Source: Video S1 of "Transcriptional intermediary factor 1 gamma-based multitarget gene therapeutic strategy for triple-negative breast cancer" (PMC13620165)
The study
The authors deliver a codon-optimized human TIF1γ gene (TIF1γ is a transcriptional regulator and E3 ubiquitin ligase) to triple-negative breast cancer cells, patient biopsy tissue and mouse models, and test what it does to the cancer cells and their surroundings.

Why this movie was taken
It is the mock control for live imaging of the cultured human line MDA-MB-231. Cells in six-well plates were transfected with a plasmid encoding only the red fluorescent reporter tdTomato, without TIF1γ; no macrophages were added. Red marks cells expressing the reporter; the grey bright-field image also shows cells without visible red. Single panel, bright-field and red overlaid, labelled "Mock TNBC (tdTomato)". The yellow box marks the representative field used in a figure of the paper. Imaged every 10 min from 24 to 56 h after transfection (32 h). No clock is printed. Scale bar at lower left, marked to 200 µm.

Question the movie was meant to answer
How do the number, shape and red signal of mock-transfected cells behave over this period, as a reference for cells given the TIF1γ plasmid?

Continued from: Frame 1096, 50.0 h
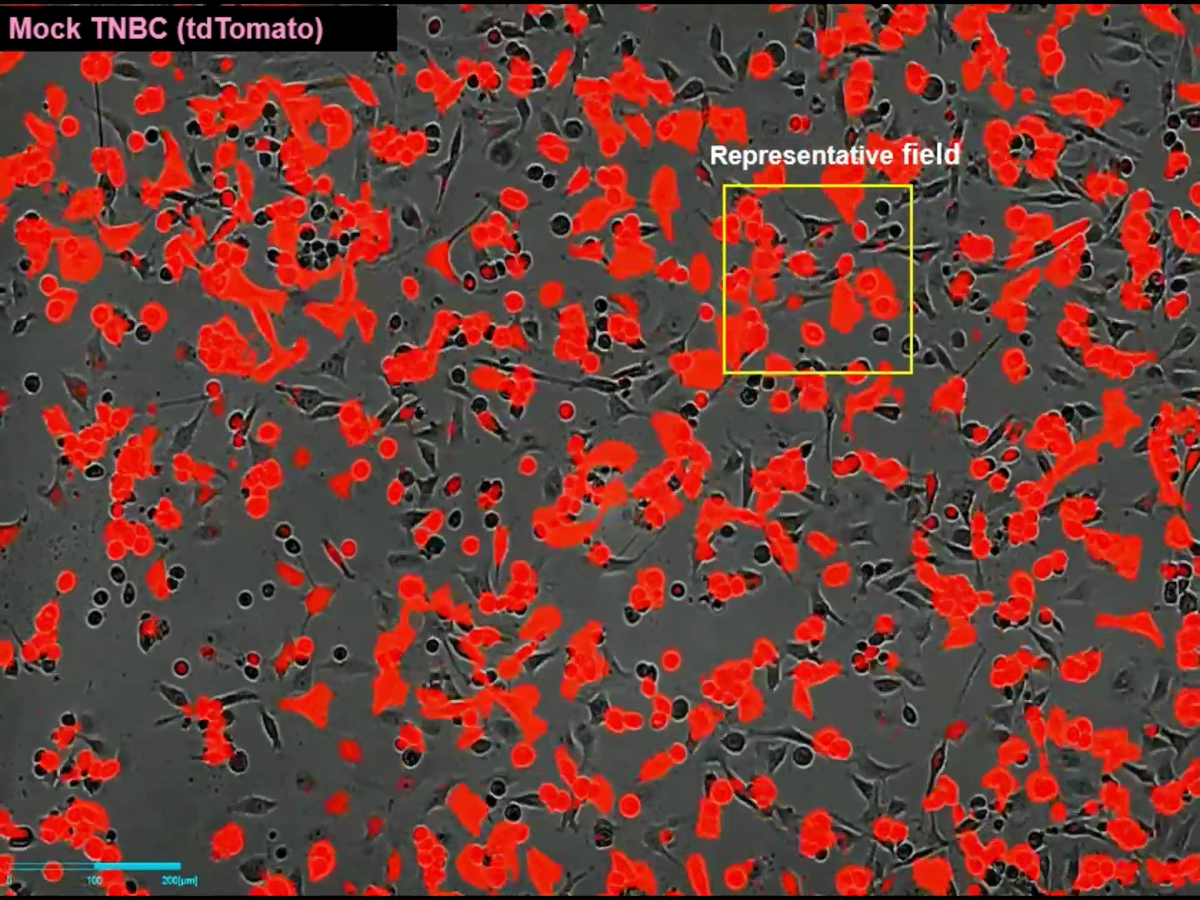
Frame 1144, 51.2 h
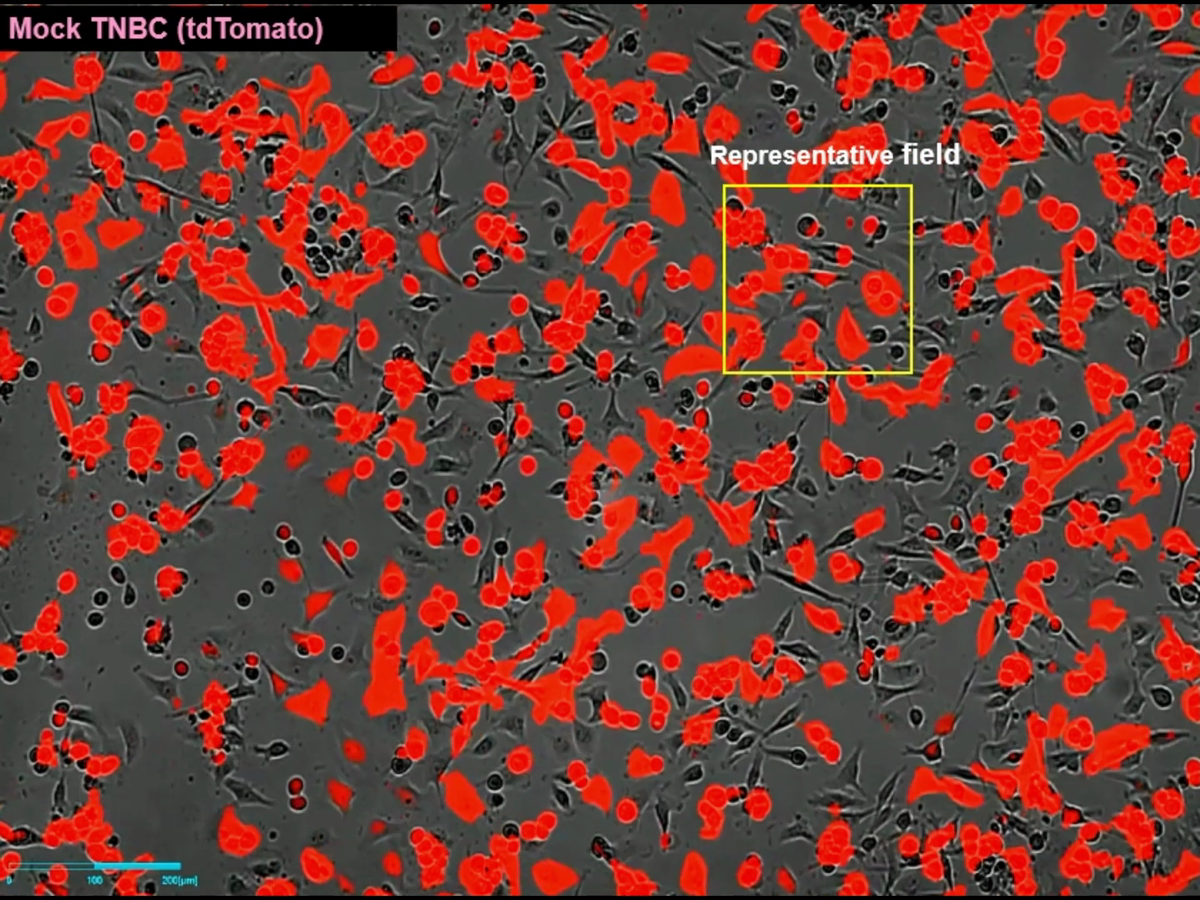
The tdTomato-positive population stays near steady state, with no clear net change in number, while cell contacts keep forming and breaking and division continues. An unlabelled sphere splits at about 50.5 h, and its daughters are already flattening by about 51 h, a prompt recovery.

Right of the boxed field, several positive cells meet by 50.6 h and their centre goes dark at 50.7-50.9 h before they separate into bars by 51.2 h. Because signal vanishes from the middle of a bright group within one imaging interval, part of this apparent ring is probably display dropout rather than positive cells surrounding unlabelled ones.

Below the box, the two cells that had shared a tether touch again by 51.2 h, forming a band over 100 µm long. Both survived and kept moving after separating. The right-hand one loses a thin process by 50.2 h, consistent with rapid rear release.

Within the box, the sheet that parted from its rounded neighbour narrows to a leaf by 50.6 h and crawls toward the lower edge, ending as a pointed cell beside the long-rounded disc. The disc itself persists as a distinct round body through 51.2 h and gains a spread positive margin on its far side, either its own renewed spreading or contact with a neighbour.

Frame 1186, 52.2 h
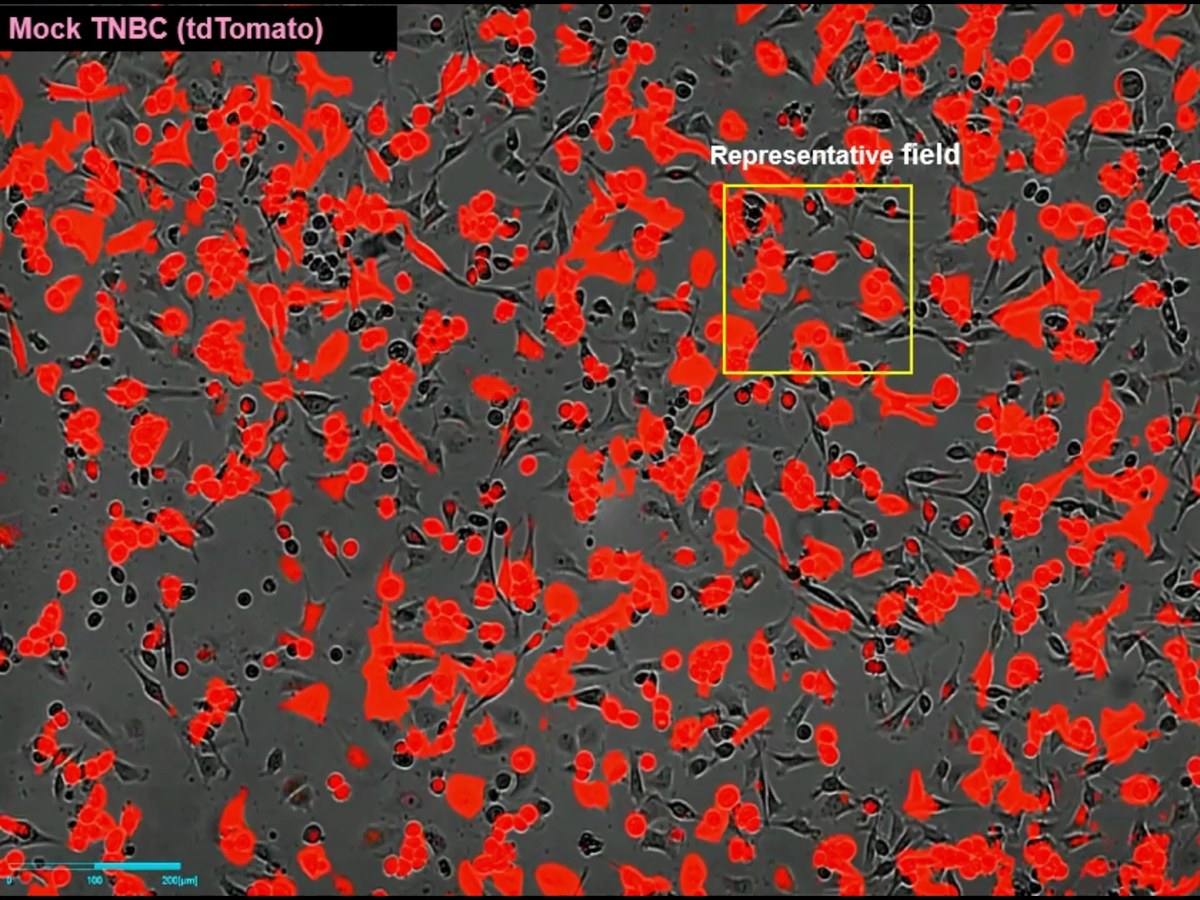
The tdTomato-positive population stays near steady state, with no clear net change in number, while its cells keep dividing and making and breaking contacts. A bright positive sphere splits into two at about 51.7-51.8 h, showing that saturated cells still complete mitosis late in the recording.

Inside the boxed field, the pointed cell near the lower edge broadens by 51.5 h, shortens to an oval by 51.8 h, then joins its left neighbour in an arch by 52.0 h. That neighbour is the long-rounded cell, whose round body is still visible within a spread positive margin. Recovery of spreading or overlap with another cell could give that appearance. Contact is likelier than fusion, because separate outlines remain visible within the arch.

In the box's upper left, a compact positive cluster partly darkens at 51.9 h, is fully positive at 52.0 h and dark-centred again at 52.2 h. Living cells cannot lose and regain tdTomato within 10 min, and round cells fill the cluster in bright field throughout, so the display is dropping out inside a bright clump.

Below the box, the band's right end rounds up by 52.2 h while its left end keeps branched processes. To the right, positive cells spread into a fan roughly 120 µm wide beside a pair of dark round cells.

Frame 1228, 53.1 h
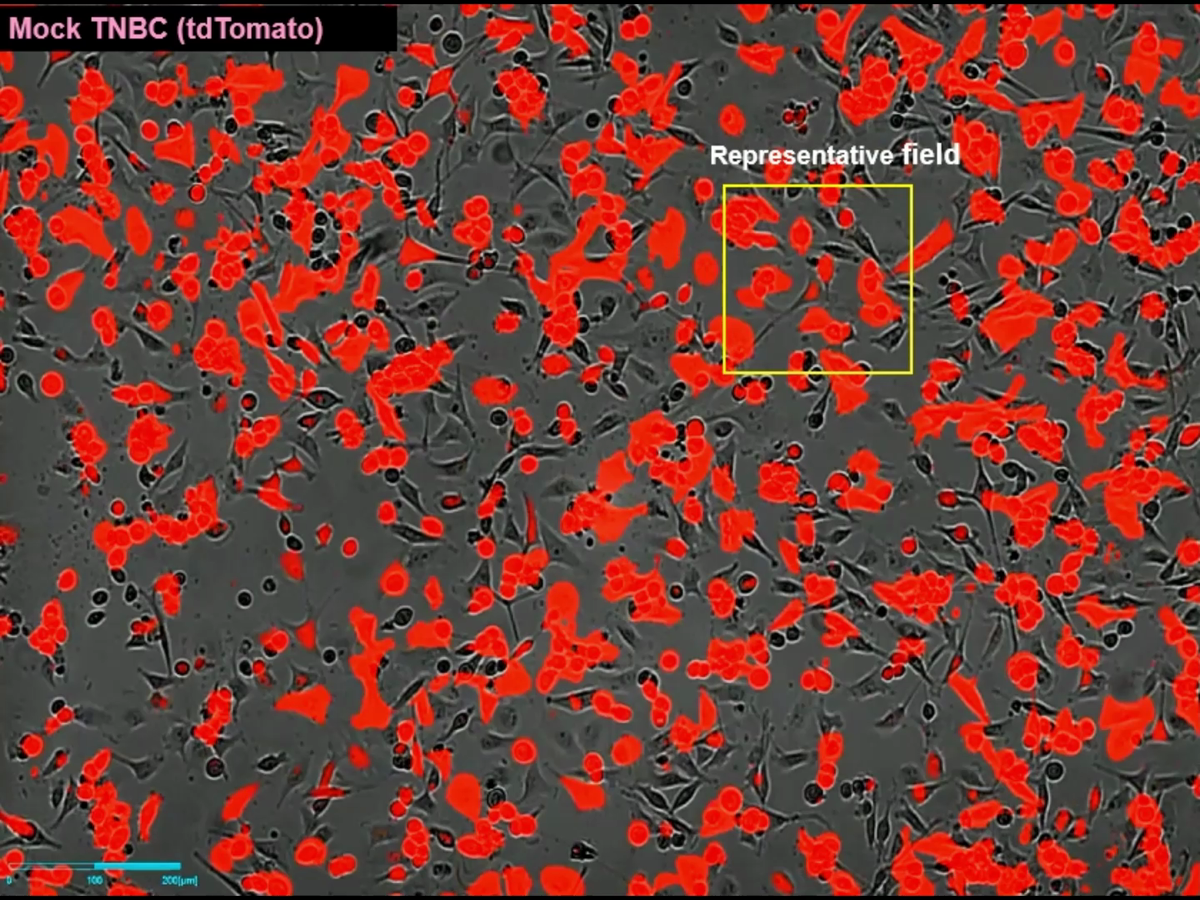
The tdTomato-positive population stays near steady state, with no clear net change in number, while its cells keep regrouping. In the box's upper left, the dark centre of the cluster fills in by 52.7 h and a bright, lobed cluster of the same round cells is there at 53.1 h. The darkening was therefore neither tdTomato leakage nor passing unlabelled cells, but most likely a display dropout over living, positive cells.

Right of the box, the fan opens by about 52.4 h, and the dark pair beside it shows as positive in the next image, so this encirclement too was at least partly apparent. Nearby, a positive polygon beside the box's edge narrows from 52.7 h into a bar roughly 80 µm long, probably by protruding at one end while the other stays anchored.

A cell with little visible signal while flat becomes a bright positive sphere by 52.7 h and splits by 53.1 h: rounding concentrates the reporter before cytokinesis.

The arch inside the box comes apart, one positive cell ending up across the lower edge, which supports contact over fusion. Below, positive cells line up by 53.0-53.1 h into a band about 150 µm long; saturation hides borders, so stretching and new contacts cannot be separated.

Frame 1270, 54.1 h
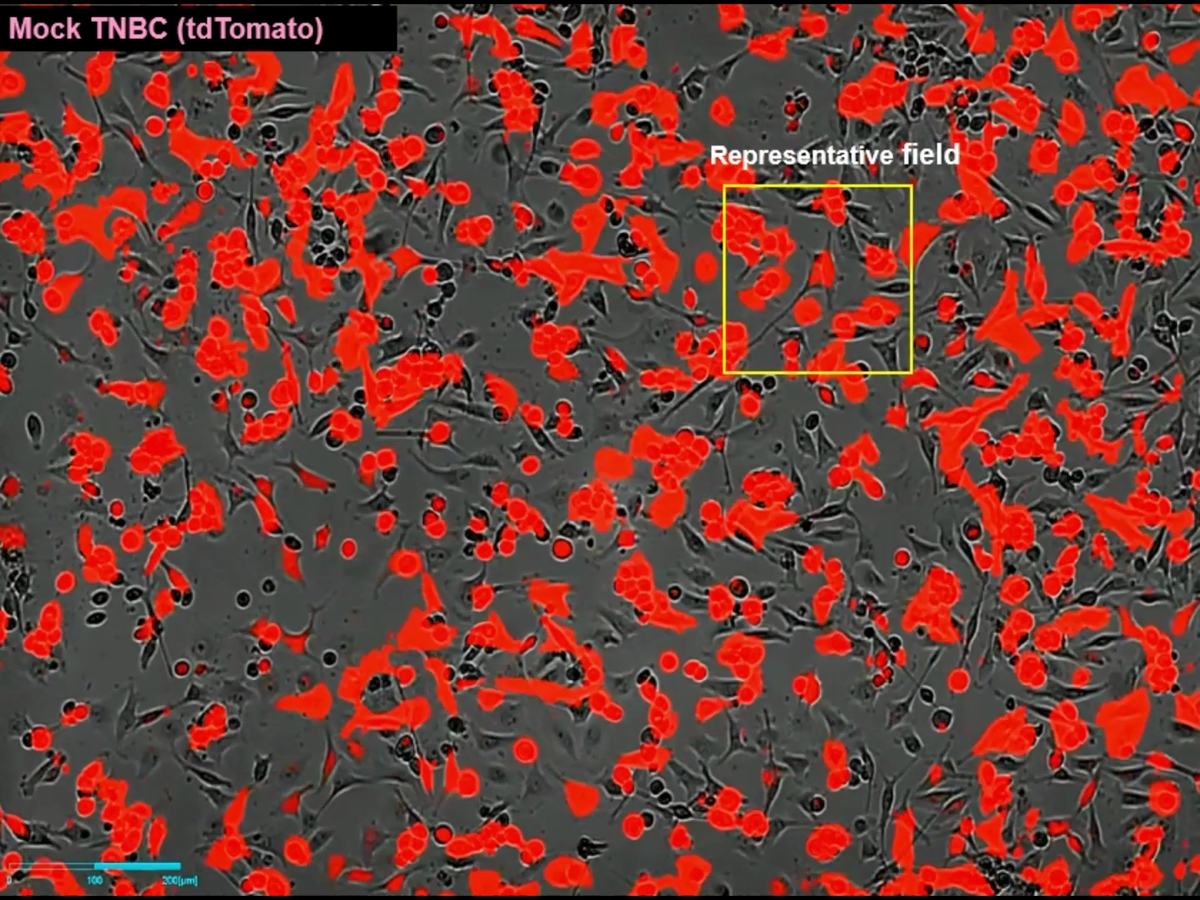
The tdTomato-positive population stays near steady state, with no clear net change in number, while its cells keep protruding, retracting and changing partners. Beside the boxed field, the positive bar draws a thin process out toward a neighbouring cluster by 53.4-53.6 h, then shortens and broadens at the box's edge by 54.0-54.2 h. Loss of the far adhesion under myosin tension, followed by re-spreading, explains this.

Below the box, the band narrows into a branched form, while the cluster beneath sends up a process from 53.8 h that meets it by 54.1 h. Protrusion thus builds new contacts as old ones shrink; saturation leaves fusion unjudged.

In the lower centre, a positive group loses displayed signal at its middle between 53.3 and 53.4 h while its round cells stay in place in bright field, so the resulting ring is at least partly a display dropout and does not show engulfment.

Inside the box, a triangular positive cell withdraws its corners to a smooth disc by 53.9 h. It stays flat, without the bright rim of the spheres that divide in this culture, which favours contraction over mitotic entry.

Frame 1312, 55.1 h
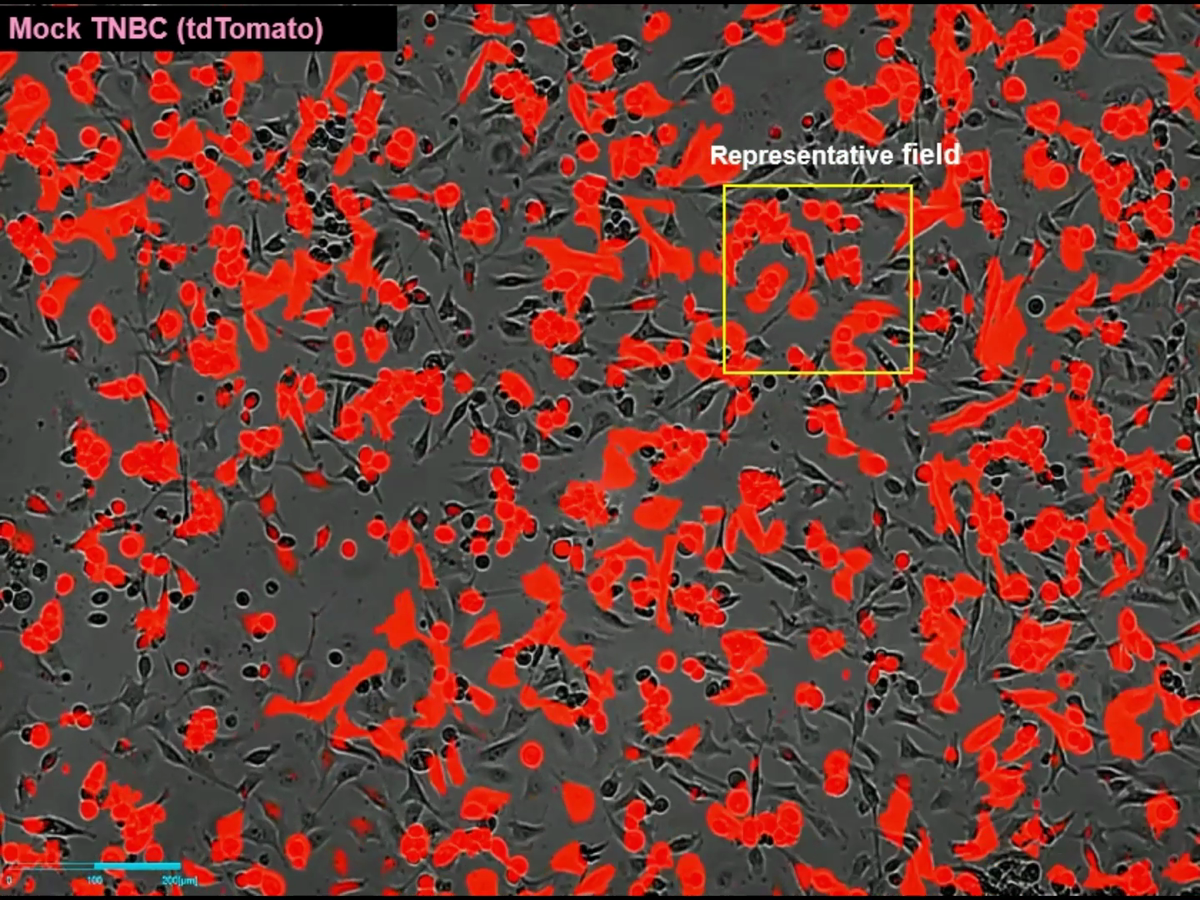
The tdTomato-positive population stays near steady state, with no clear net change in number, while actomyosin-driven crawling keeps splitting and rebuilding contacts. Right of the boxed field, a broad polygon becomes a many-armed star by 54.6 h, resolves into a wedge above an oval by about 54.7 h, then into a tall sheet roughly 130 µm long by 55.0 h. The wedge-and-oval stage suggests two overlapping cells sliding into alignment, rather than one cell with competing fronts.

Below it, a branched band sheds its upper arm by 54.8 h as a separate bar that persists, again favouring contact over fusion. The cell at the box's edge extends to neighbours above, then sends points back into the box by 55.1 h.

Inside the box, two lower groups curve into a C. The flat disc has stayed round for over an hour without daughters, as expected if it had only withdrawn its corners. By contrast, unlabelled spheres elsewhere go from rounded to paired within about 10-20 min around 54.7-54.8 h, so mitosis still runs normally in this culture at 55 h. Left of lower centre, the dark-centred group remains irregular, with some unlabelled cells lying between positive ones.

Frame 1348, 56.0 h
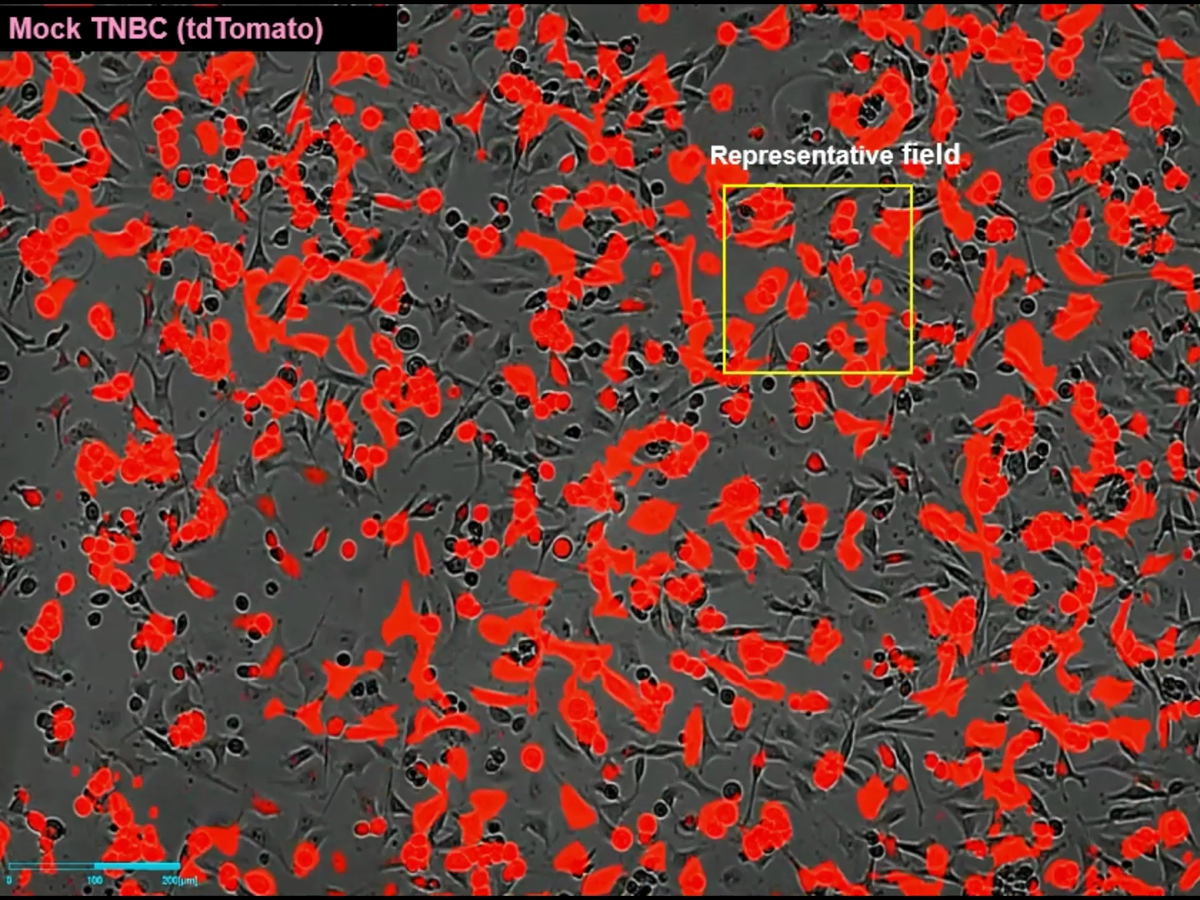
The culture ends the recording at its reporter plateau, with no clear net change in tdTomato-positive cells and continued crawling. Right of the boxed field, the tall sheet splits by 55.4 h into a narrow bar and a broad polygon, which then lengthen and move independently; this supports the earlier two-cell reading. Near the right edge, a positive bar stays thick until about 55.6 h, then its rear thins to a dim strand roughly 100 µm long, probably a still-anchored tail whose cytoplasm has drained forward.

Inside the box, the flat disc grows a point by 55.6 h without daughters, confirming reversible contraction rather than mitosis. The C below closes around a small gap by 55.7 h; because displayed signal can drop out inside bright groups, neither encirclement nor engulfment follows. An unlabelled sphere splits at about 55.6-55.8 h.

Over 32 h, mock cells thus showed early reporter onset and then a plateau, sustained motility, many divisions concentrated in the first ten hours but continuing to the end, and some death. Cell-covered area rises from roughly 70% to 85% of the field, with open substrate remaining, which fits modest net growth or greater spreading; total cells were not counted.

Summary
MDA-MB-231 cells adhere loosely to one another and crawl by protrusion followed by rear release. Their tdTomato signal reports accumulated plasmid expression. About 70 cells among many hundreds are positive at 24 h and about 300 by 28.1 h, too fast a rise for division, so previously dark cells must have begun to show reporter. The count is nearly level from about 31 h, while positive area still climbs from 23% to 30% of the field by 40 h and then holds near 31-32%. Division is frequent: at least forty mostly unlabelled cells round up and split before 27.6 h, and dozens more by 34 h. Fewer are recognisable later (about a dozen between 34 and 45 h, at least eighteen between 45 and 56 h), although saturation hides an increasing share. Bright cells divide too (44.2-44.5 h, 51.7-51.8 h). One dim cell splits into about four lobes at 36.6 h and at least three daughters re-spread by 37.5 h, a multipolar division. One cell blebs from 31.2 h and loses its signal by 36.5 h, a probable death. Throughout, spread cells cycle between polygons, spindles and flat discs, and contacts form and break, so fusion is not needed to explain patches.

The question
Largely answered for reporter and shape, partly for number. Mock cells gain reporter steeply between 24 and about 31 h, more slowly to about 40 h, then keep a broadly steady positive population to 56 h. Shapes stay mixed and changeable, with motility and division continuing to the end and no wholesale death. Cell-covered area rises from about 70% to 85%, but total number was not counted, so net growth remains uncertain. Saturation hides brightening, dilution and borders. The signal display also drops out inside bright clumps, so dark centres there are not reliable evidence of unlabelled cells. The file holds about 225 distinct images where 32 h at 10 min would give 193, so absolute times and durations could be off by some 15%. There is no untransfected culture, so transfection stress cannot be separated from normal behaviour, and this movie cannot itself show any TIF1γ effect.

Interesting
First, a viable multipolar division occurs without TIF1γ (36.2-37.5 h), with unequal tdTomato among the daughters. Extra centrosomes are common in this line, about 35% (PMC12121739), but were not seen here. Confidence is high for more than two daughters, low for the cause. Histone and centrin reporters would test it, and the baseline rate matters when abnormal divisions are scored after TIF1γ.

Second, early daughters mostly re-spread within about an hour, whereas several pairs born near 27 h stay round for two hours or more, and one touching pair at 28.5 h turns positive in both members together. Plasmid may enter at nuclear-envelope breakdown and expression or transfection stress may then hinder spreading. Confidence is high for delayed spreading in some pairs, low for the link. Lineage tracking of reporter onset against time since division, with reagent-only controls, would separate these.

Third, apparent rings of positive cells around dark ones (48.6, 50.7, 52.2 h) often appear or vanish within one imaging interval while the same round cells stay in bright field. Display dropout, perhaps from background subtraction or clipping, is the likeliest cause; some unlabelled cells do lie between positive ones. Confidence is high for the switching, moderate for its origin. The raw fluorescence channel would settle it before any engulfment is claimed.

